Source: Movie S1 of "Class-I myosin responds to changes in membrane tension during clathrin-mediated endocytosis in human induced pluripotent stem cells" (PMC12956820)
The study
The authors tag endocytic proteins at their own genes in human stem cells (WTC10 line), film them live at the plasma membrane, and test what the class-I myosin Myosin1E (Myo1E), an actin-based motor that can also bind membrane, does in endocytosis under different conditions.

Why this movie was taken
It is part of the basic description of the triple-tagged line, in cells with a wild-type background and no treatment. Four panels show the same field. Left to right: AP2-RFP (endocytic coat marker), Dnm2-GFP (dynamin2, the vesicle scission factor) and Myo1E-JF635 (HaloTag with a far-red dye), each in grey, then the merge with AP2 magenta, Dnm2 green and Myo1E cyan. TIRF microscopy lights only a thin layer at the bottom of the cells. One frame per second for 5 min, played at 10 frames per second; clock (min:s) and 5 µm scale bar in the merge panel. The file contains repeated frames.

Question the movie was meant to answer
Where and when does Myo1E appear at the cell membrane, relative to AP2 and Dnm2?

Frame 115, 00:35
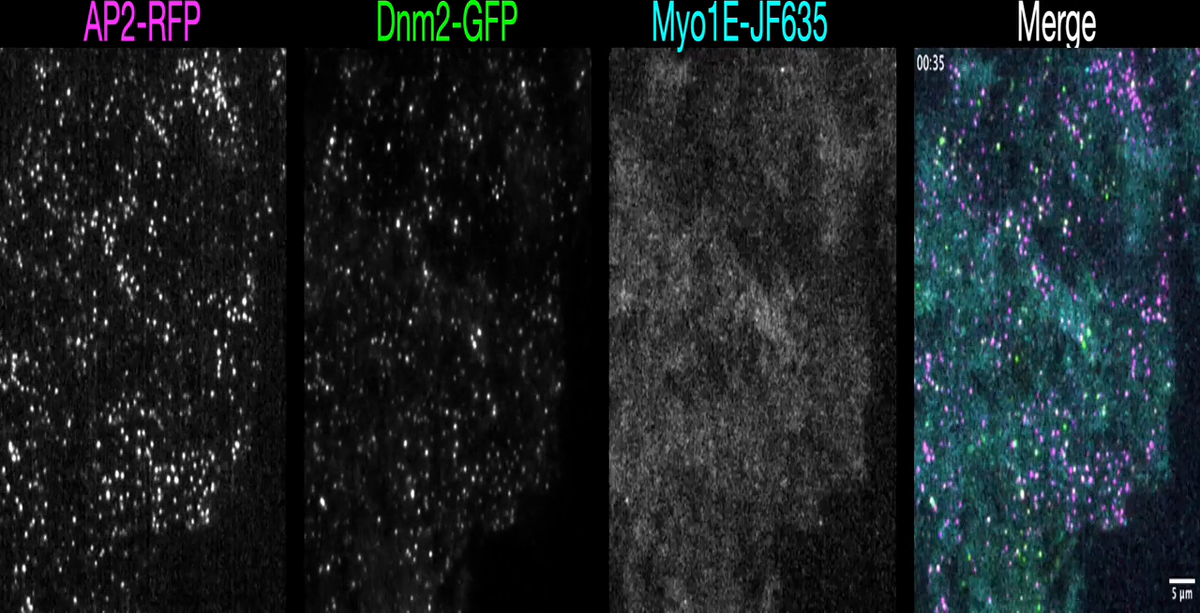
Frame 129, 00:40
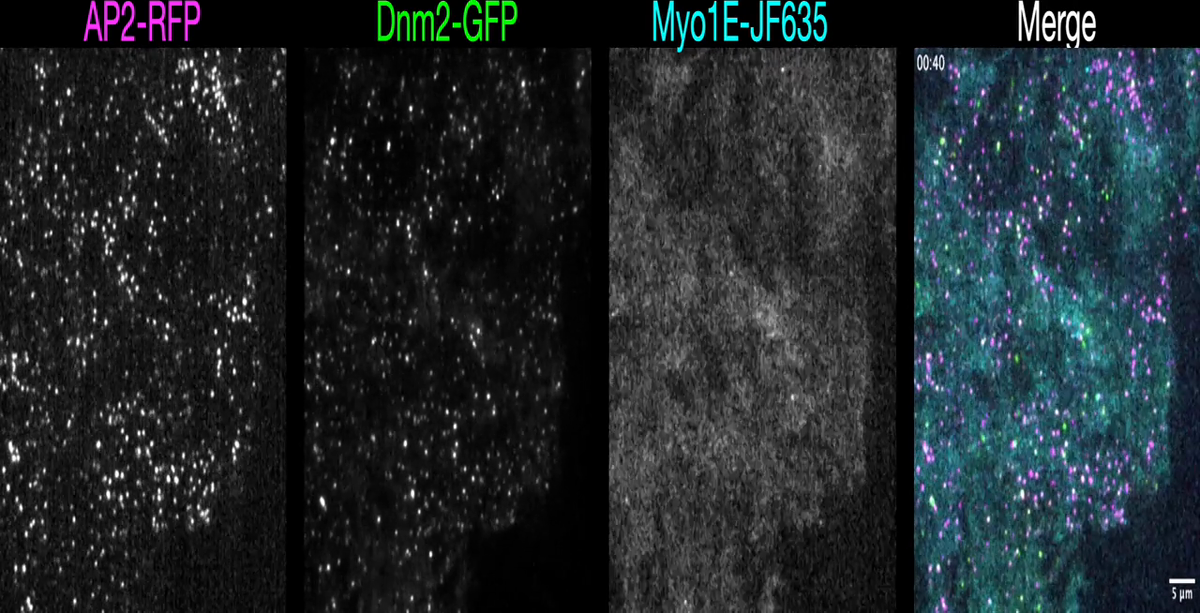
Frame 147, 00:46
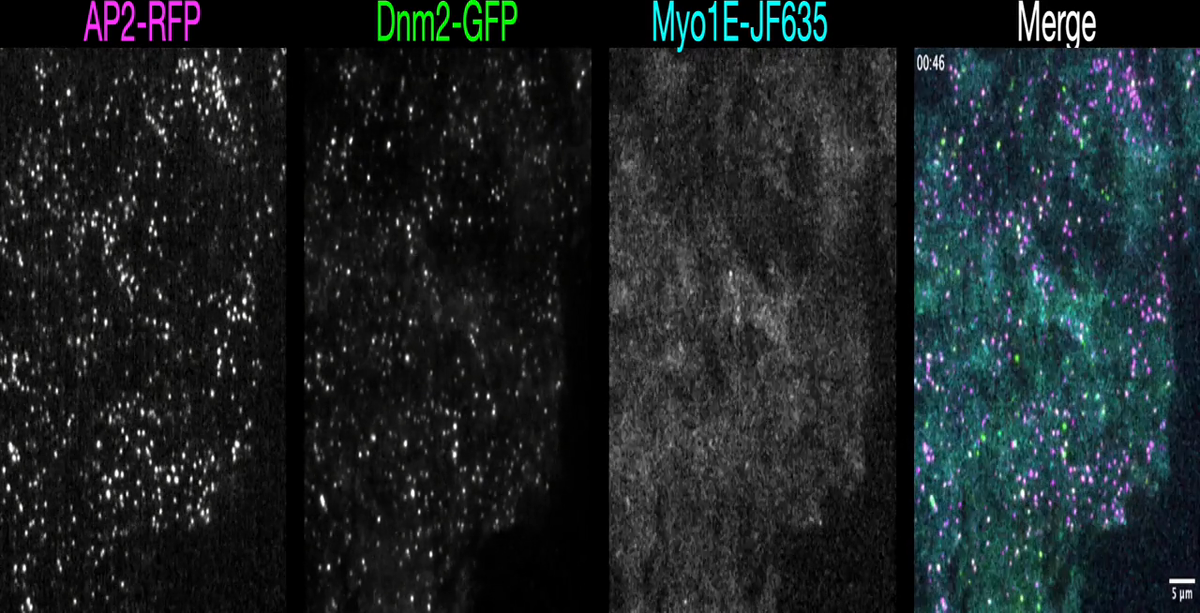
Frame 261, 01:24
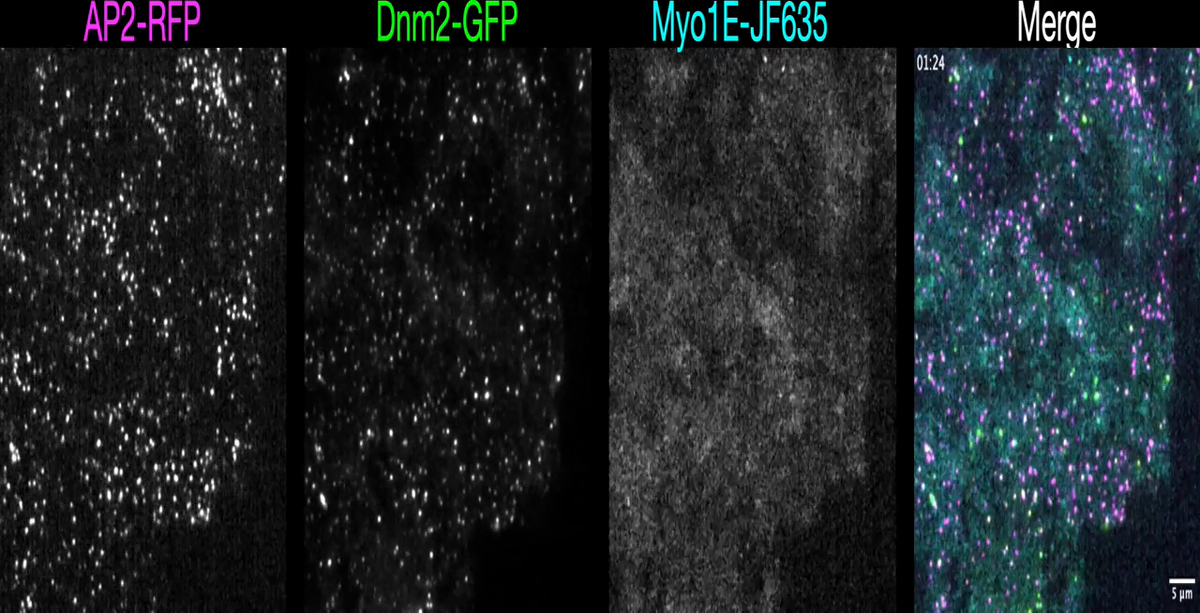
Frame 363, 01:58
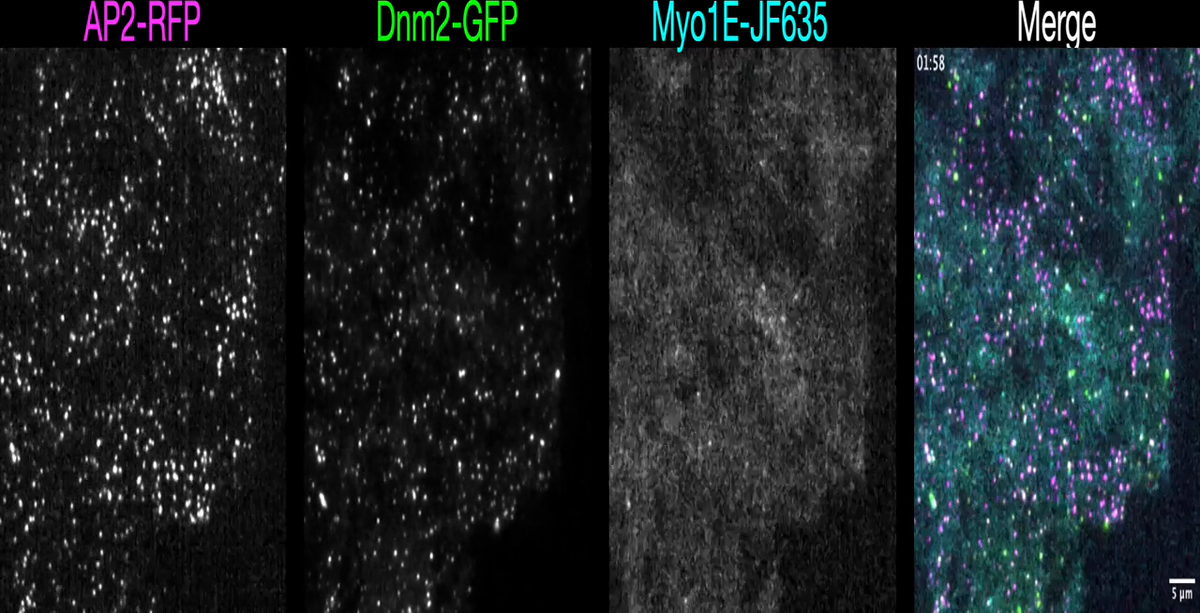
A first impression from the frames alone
One slow coat loses Myo1E first and dynamin2 about 20 s later, while AP2 stays. Frames: Myo1E is on this site from about 00:06 and is brightest near 02:17. It weakens from about 02:25 and is almost gone by 02:45. Dnm2 collapses at about 02:44 to 02:49 and AP2 does not change. Established: vesicle departure should carry coat, dynamin and actin machinery out of the TIRF layer nearly together. Inference: the late machinery is dismantled in order on a retained coat, so dynamin2 is not enough to hold Myo1E. Losing the motor or its actin might destabilise the dynamin collar, or both may follow a common earlier cause. A vesicle budding from part of a larger clathrin plaque is the main alternative.

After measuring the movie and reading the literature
Motor fades before dynamin at one slow site
At one slow uptake site the motor Myo1E faded before dynamin while a coat spot stayed, but the losses overlap, the paper already reports this order on average, and the dynamin is a streak about 2 micrometres long lying mostly beside the coat, not an elongated coat.

Vesicle uptake at clathrin coats ends with late proteins, including the motor Myo1E and the scission protein dynamin2 (Dnm2). The first reader saw, at one slow site, Myo1E leave first, Dnm2 about 20 s later, and AP2 stay.

What cannot be tested here comes first: the movie has no scission, membrane or actin marker and no perturbation, so neither budding nor cause can be judged. The lag was not clearly repeated in the other Myo1E movies (0 of 3).

The site is real, but its description changes. The movie is squeezed about twofold sideways. Corrected, AP2 is two spots that move apart; the upper fades and one compact spot remains. The elongated object is Dnm2: a streak growing from about 1 to just over 2 µm, mostly beside the remaining AP2 spot, with Myo1E along it.

At its centre Myo1E falls about 18 s before Dnm2. Over the whole structure the gap is about 5 s with overlapping intervals, and at the lower end there is no clear order. A Myo1E spot returns there at about 156-161 s and lingers until about 164-170 s. Dnm2 is clipped on screen until about 150 s. AP2 is nearly level through the loss, although a few clipped pixels could hide a small change; it declines after about 210 s. Background and focus do not explain the fall.

In Movie S1, 16 of 22 long-lived Dnm2 losses with Myo1E show a Myo1E lead over 2 s and 4 the reverse; the median is 9.5 s. Displaced positions rarely pass and do not lead. Against this, the spread is wide, the last-burst method favours a lead, only 7 events pass a stricter threshold, and S7 leans the other way. ArpC3 shows no lead over Dnm2.

The source paper states that Myo1E disappearance precedes that of Dnm2 and plots it in Fig. 1C. Coats persisting after scission are described in PMC3062526. What I did not find in the parts read is the long Dnm2 streak beside a retained AP2 spot, seen at one site. Figs 2-5 were not opened as images.

My inference is a hotspot of several unresolved Dnm2/Myo1E elements beside a lasting coat. Collar destabilisation by Myo1E loss is untested. A dynamin-coated bridge is the more novel reading, and needs a membrane marker, unclipped raw data and super-resolution.

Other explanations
1. Ordered dismantling of one machine, Myo1E or actin loss destabilising the dynamin collar (about 12%). For: central order; 16 of 22 leads in Movie S1. Against: Myo1E at the lower end persists with the last Dnm2; S5-S7 do not repeat it. In Movie S2 ArpC3 at long-lived sites tends to outlast Dnm2 (median -6.5 s, n = 24; null +2 s, n = 11), though ArpC3 is bright everywhere there. The causal test (acute Arp2/3 or motor inhibition) cannot be run.

2. A dynamin-coated tubule or bridge between two separating AP2 spots, carrying Myo1E (about 15%). For: the streak grows as the spots move apart. Against: 1 clear site only, diffraction-limited and clipped, no membrane marker; a row of pits or an off-coat Dnm2 patch looks the same.

3. Chance: an ordinary Myo1E fluctuation at a site where Dnm2 happened to go next (about 12%). For: wide lag spread, 4 of 22 reversed, no clear repeat in other movies. Against: the Movie S1 excess over displaced positions.

4. Lag created mainly by Dnm2 clipping (about 4%). For: 13-23 clipped pixels. Against: 13 unclipped sites show a median of 8 s; lag does not correlate with clipping (rho -0.03, p = 0.88).

5. Focus, bleaching or background change (about 2%). Against: steady local Myo1E background, nearly steady AP2, Myo1E still visible on the neighbouring cluster at 150-160 s.

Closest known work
Nearest: PMC12956820 (source; opened). Same: Myo1E disappears before Dnm2 on average; Myo1E sites are longer-lived with more Dnm2. Differs: averaged events; no retained coat or streak described in what I read.

PMC3062526 (Taylor 2011; opened in passages). Same: scission events at coats that persist ('non-terminal'); Myo1E grouped in the dynamin module; dynamin1 continues at retained coats. Differs: fibroblasts with a pH-based scission mark; no 2 µm Dnm2 streak in the passages read.

Left as new: only the 1-site description of a Dnm2 streak about 2 µm long, mostly off the AP2 spot, with Myo1E for over two minutes.

Not opened, abstract openings only: PMC9217951 (actin at stalled sites), PMC9576739 (branched actin at coat edges), PMC2731173 (pits and plaques). The commentary PMC13099599 could not be read because calls ran out.

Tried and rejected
Fixed 20 s lag: rejected (whole structure about 5 s; wide spread). Focus/background: rejected. Clipping as sole source: not supported.

Repeat in other Myo1E movies, Dnm2 tracks of 60 s or more. Looser threshold: S5 median 0.5 s (n = 6; displaced positions pass 10 of 180, so about 2.5 expected by chance), S6 3.5 s (n = 10; about 1 by chance), S7 -7 s (n = 11; about 3 by chance). Stricter: S5 one event (41 s), S6 13 s (n = 6), S7 -0.5 s (n = 6). Low numbers, so a weak negative, but it does not support a general lead.

ArpC3: S2 long-lived -6.5 s (n = 24), stricter -10 s (n = 5); S3 1.5 s (n = 18; null 2 s, n = 19), stricter 13 s (n = 3; null 9 s, n = 5): no lead beyond the null.

Elongated Dnm2 in Movie S1: 32 detections among 5,654 Dnm2 objects in 30 sampled times, with repeats of the same sites; the target reaches the greatest length. Whether the others are tubules or neighbouring pits was not resolved.

First cohort run failed on a code error and was redone.

